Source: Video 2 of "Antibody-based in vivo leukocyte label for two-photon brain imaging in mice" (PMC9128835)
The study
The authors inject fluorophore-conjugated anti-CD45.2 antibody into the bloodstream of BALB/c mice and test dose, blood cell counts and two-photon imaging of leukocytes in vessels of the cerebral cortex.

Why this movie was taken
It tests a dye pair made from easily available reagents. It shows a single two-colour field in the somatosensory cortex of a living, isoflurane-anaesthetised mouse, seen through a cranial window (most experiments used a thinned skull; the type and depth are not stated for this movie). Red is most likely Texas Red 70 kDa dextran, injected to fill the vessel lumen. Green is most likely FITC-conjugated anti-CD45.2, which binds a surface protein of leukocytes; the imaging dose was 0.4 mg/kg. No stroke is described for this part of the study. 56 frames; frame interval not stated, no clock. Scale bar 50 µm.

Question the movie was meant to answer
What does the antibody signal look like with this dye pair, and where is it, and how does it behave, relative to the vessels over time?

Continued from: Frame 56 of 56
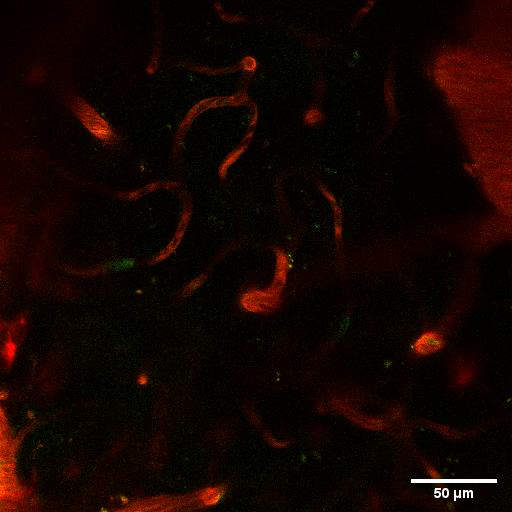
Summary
Cortical capillaries carry plasma, red cells and occasional leukocytes through lumens barely one cell wide. Dextran, probably Texas Red, marks the plasma, and anti-CD45.2 probably marks leukocytes. With no clock, times are frames. At frame 1, two labelled cells sat at faint capillary ends. The lower one shrank at frame 10 and was gone at frame 11, and dextran reached its former site, suggesting release from inside the lumen. Another labelled cell occupied that same spot at frame 52 and left within one frame. The upper one, about 14 µm long and 6 µm wide, stayed to frame 56 and shortened slightly over the last few frames. The plasma pattern above it was renewed from frame to frame, so blood still reached or nearly reached it.

Throughout, other leukocytes passed singly or in small bursts. In capillaries they replaced dextran as plugs about 11–27 µm long (28, 32, 37, 41, 56), usually cleared within one frame. In wider vessels they were thin streaks with plasma around them (19, 38), probably sheared by fast motion during the scan. Near the broad edge vessel's wall, label moved about 9 µm between frames 22 and 23 and then vanished, which could be rolling or separate cells. Red cells and plasma redistributed among branches without lasting blockage. Dextran stayed largely within vessels, and no leukocyte was seen crossing a wall.

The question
The movie answers this partly: clearly for appearance and location, less so for behaviour. The antibody signal marks discrete, cell-sized bodies that are separable from dextran, sometimes with a brighter rim than core (41), as expected of a surface label. Most lie inside lumens, either replacing dextran (28, 37, 56) or surrounded by it (19, end-on vessel at 22). Most pass within a frame; one is held throughout, and another was held through frame 10. Small fixed specks outside vessels, many bright in both channels, are probably autofluorescence and could be miscounted as label. Bright dextran also leaves a faint copy of itself in the antibody channel, so weak label over bright plasma needs caution. The missing frame interval prevents speeds or dwell times, a single plane hides exits, and without an isotype control or second marker, leukocyte identity rests on the antibody and the cells' behaviour.

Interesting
1. One leukocyte stays while its neighbour leaves, and a later cell at the neighbour's site (52) is gone in one frame. The site therefore does not trap every cell. The upper cell may be wedged or integrin-bound, with plasma seeping past. In healthy mouse brain, leukocytes are reported to stall transiently in about 0.4% of capillaries (PMC9107322), so a rare held cell is not unexpected. I am fairly confident of retention, but not of its cause or complete blockage. Timed z-stacks, a neutrophil marker such as Ly6G, and integrin blockade could separate these possibilities.

2. The winding capillary, from its bend along its lower limb, carries a labelled plug in at least eleven frames (7, 18, 21, 26, 28, 30, 32, 37, 47, 49, 56). It could be a preferred route, set by flow or branch geometry. The repeats are clear, but preference is uncertain because this limb is long and in focus. Counting cells per capillary against red-cell flux in several mice would test it.

3. Dextran is depleted on the bend side of those plugs clearly in eight of the eleven and weakly in two more (47, 49); only the plug at 30 lacks a gap. Plasma on the outer side is often brighter than usual. Red cells probably queue behind slow leukocytes travelling outward. The asymmetry is consistent, but direction was never seen directly. Fast line scans with labelled red cells would measure direction and local hematocrit.

